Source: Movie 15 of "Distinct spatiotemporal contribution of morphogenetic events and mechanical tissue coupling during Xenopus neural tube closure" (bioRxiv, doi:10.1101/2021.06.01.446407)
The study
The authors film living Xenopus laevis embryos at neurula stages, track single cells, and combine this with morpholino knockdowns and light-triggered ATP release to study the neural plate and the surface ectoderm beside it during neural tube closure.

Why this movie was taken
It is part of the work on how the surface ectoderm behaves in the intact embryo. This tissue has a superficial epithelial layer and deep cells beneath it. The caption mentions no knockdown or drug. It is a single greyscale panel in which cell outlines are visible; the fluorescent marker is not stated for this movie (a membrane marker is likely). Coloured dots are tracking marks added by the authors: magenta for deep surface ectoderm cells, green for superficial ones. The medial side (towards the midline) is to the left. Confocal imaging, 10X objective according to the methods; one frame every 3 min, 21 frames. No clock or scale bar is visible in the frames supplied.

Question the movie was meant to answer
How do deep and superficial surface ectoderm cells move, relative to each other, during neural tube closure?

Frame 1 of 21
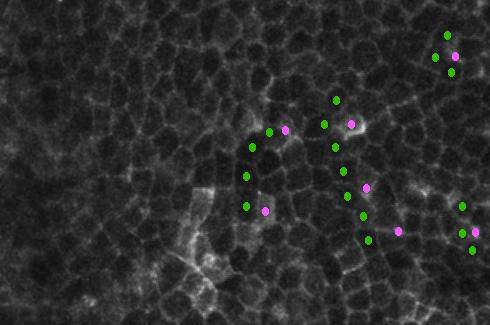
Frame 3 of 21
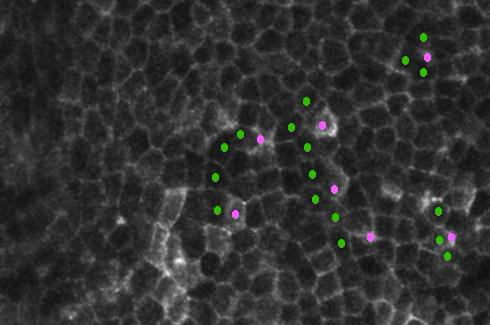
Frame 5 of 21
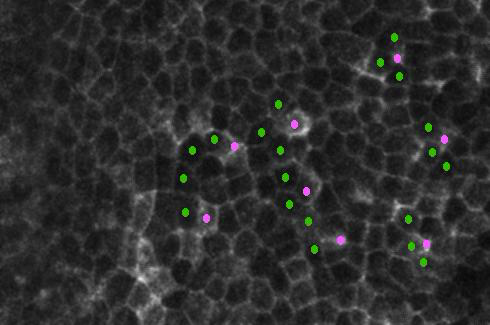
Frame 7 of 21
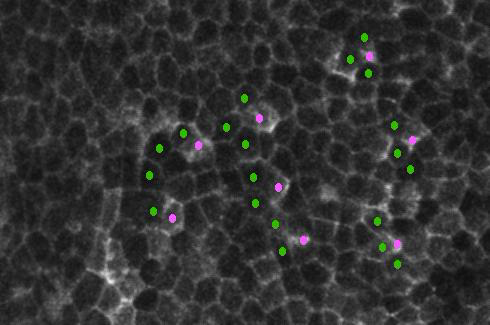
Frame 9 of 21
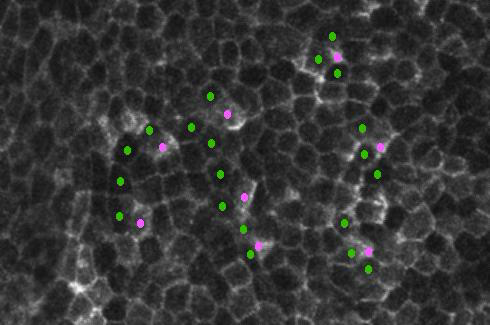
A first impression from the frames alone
The tissue extends along the midline axis by about 30% in an hour without narrowing across it. Frames: the distance between the end-most lateral groups grows by about 30%. The mid-field row grows by more than a third by frame 19 and the medial arc by roughly a quarter by frame 16. The mid-field to lateral distance also grows, so this is area spreading and not convergent extension, in which one axis shrinks as the other grows. Unroofing of a tissue tilted down the flank could enlarge the mediolateral dimension, but explains extension along the midline less easily. Inference: the ectoderm may be thinning or adding surface cells to supply the area needed to cover the closing tube. Single intervals hid this because each adds only one to two per cent.

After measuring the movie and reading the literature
Frog skin beside neural plate lengthens head-to-tail
While the frog neural tube closes, the skin layer beside it is carried towards the midline and, in the three control recordings measured besides lateral-to-medial travel, also lengthens along the head-to-tail axis (about 30% an hour in this movie); whether it keeps its width is undecided because the surface is curved.

The surface ectoderm beside the closing neural tube travels towards the midline. In Movie 15 it also lengthens at right angles to that travel. The lateral deep pair separates by 34%, the mid-field row lengthens by 40% by frame 19 and the medial arc by 23% by frame 16. Matching membrane texture with the dots masked gives positive anteroposterior strain in 20 of 20 intervals, multiplying to 1.32. The observation is not a dot-placement error.

The decisive tests of cause and of true width cannot be run here: there are no z-stacks, no region-matched replicate knockdowns and no reliable cell outlines.

The claim that the tissue does not narrow holds only for the projected image. The medial band narrows in 18 of 20 intervals and the lateral band widens in 20 of 20. In that lateral band raw widening exceeds lengthening in 19 of 20 intervals, which counts against a purely lengthwise strain. A flank rolling into view would also produce such widening. A simple cylinder correction gives 4-18% narrowing and 5-20% area gain at the most likely radius, but it depends strongly on the unknown midline position. 'Area spreading and not convergent extension' is therefore not established. A mixture is more likely.

Lengthening repeats in control recordings of three of three other movies: Movie 16, before and after apical constriction, though weakly rostrally, Movie 20 and Movie 21. In the lateral part of Movie 20, away from the neural plate, the control lengthens at 0.0104 per frame in 41 of 41 intervals and the Vangl2 panel at 0.0012; control exceeds morphant in all 41 paired intervals. A control-sized synthetic stretch is recovered from morphant frames. But this is one embryo each, and the fields differ. The morphant rate rises late, the control gradient is not monotonic, and the Shroom3 panel is also weak although convergent extension is reported intact there. Movie 5 appears to show the same two embryos. Coupling to convergently extending dorsal tissue is the best inference, not a demonstrated cause.

The source reports part of this. Fig. 5E-F shows ectodermal cells enlarging, the text says the tissue expands passively, and Supplementary Fig. 3B shows tracks fanning out. Fig. 1 treats neural plate only. The published version attributes enlargement to mediolateral movement of the neural plate. What is left as new is the direction and gradient of the strain. Eight limited searches found no such measurement in frog neurula ectoderm; mouse closure-point ectoderm cells are known to be elongated rostrocaudally.

Whether cells stretch, rearrange, divide or are added is undecided. Passive lengthening beside an extending axis is expected, so this is a quantified new case of a known kind.

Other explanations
(a) Area spreading, not convergent extension (first reader): about 25% in pure form. For: projected patch area +24 to +46%; lateral band widens in 20/20 intervals; the paper's SE cell areas rise; no obvious insertion seen in the one row viewed. Against: medial band narrows in 18 of 20 intervals; lateral widening is near what a rolling flank predicts (inference); cylinder correction gives narrowing.
(b) Autonomous SE lengthening, or lengthening of the whole embryo by mesoderm: about 15%. No movie separates this from coupling to neural plate.
(c) Projection creates the AP lengthening: about 7%. Rolling about AP leaves y unchanged; vertical drift is about 1 px/frame. AP slope change not excluded without z.
(d) Dot error, zoom or drift: under 2%.
(e) Surface cells added by intercalation or division: cannot tell; this concerns mechanism and can coexist with the others. Lateral-patch count 40 to 45-50, mean cell area 491 to about 545 px, within segmentation error.

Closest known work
Nearest: PMC9340557 (opened by passages; published version of the source). Same tissue, SE area increase and coupling to neural plate; Left as new: the AP-versus-ML strain, its gradient, and the AP difference between control and Vangl2 panels.
PMC10618430 (opened by passages): mouse midline SE cells at the closure point are rostrocaudally elongated, not from tension anisotropy; cell shape, not tissue strain.
PMC10177618 (opened by passages): axolotl axial elongation; epidermal grafts stay at their axial level; later stages.
PMC5106510 (opened by passages): Xenopus vertex model, periodic along AP, no AP stretch.
PMC4865533, PMC5896886: title and opening only; epiboly by radial intercalation, and axis-elongation forces.
Eight title/abstract searches of open papers found no AP-versus-ML strain for Xenopus neurula SE; that is not proof of absence.

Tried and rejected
Automatic segmentation: over- and under-splits; weak evidence only. Texture anisotropy as a cell-shape readout: detects a synthetic 1.3x stretch (+0.18-0.20), but patch values rise 0.05 to 0.175 then return to 0.056; no verdict. Spherical correction of Movie 16: not attempted, outline truncated. Movie 21 control automatic linking failed; hand pairing by colour used, with repeated colours assumed in order. Nine-dot green fit f5-21 gave ML 0.80 and is ill-conditioned. Movie 5 as a second Vangl2 sample: appears to be the same embryos as Movie 20, rejected.

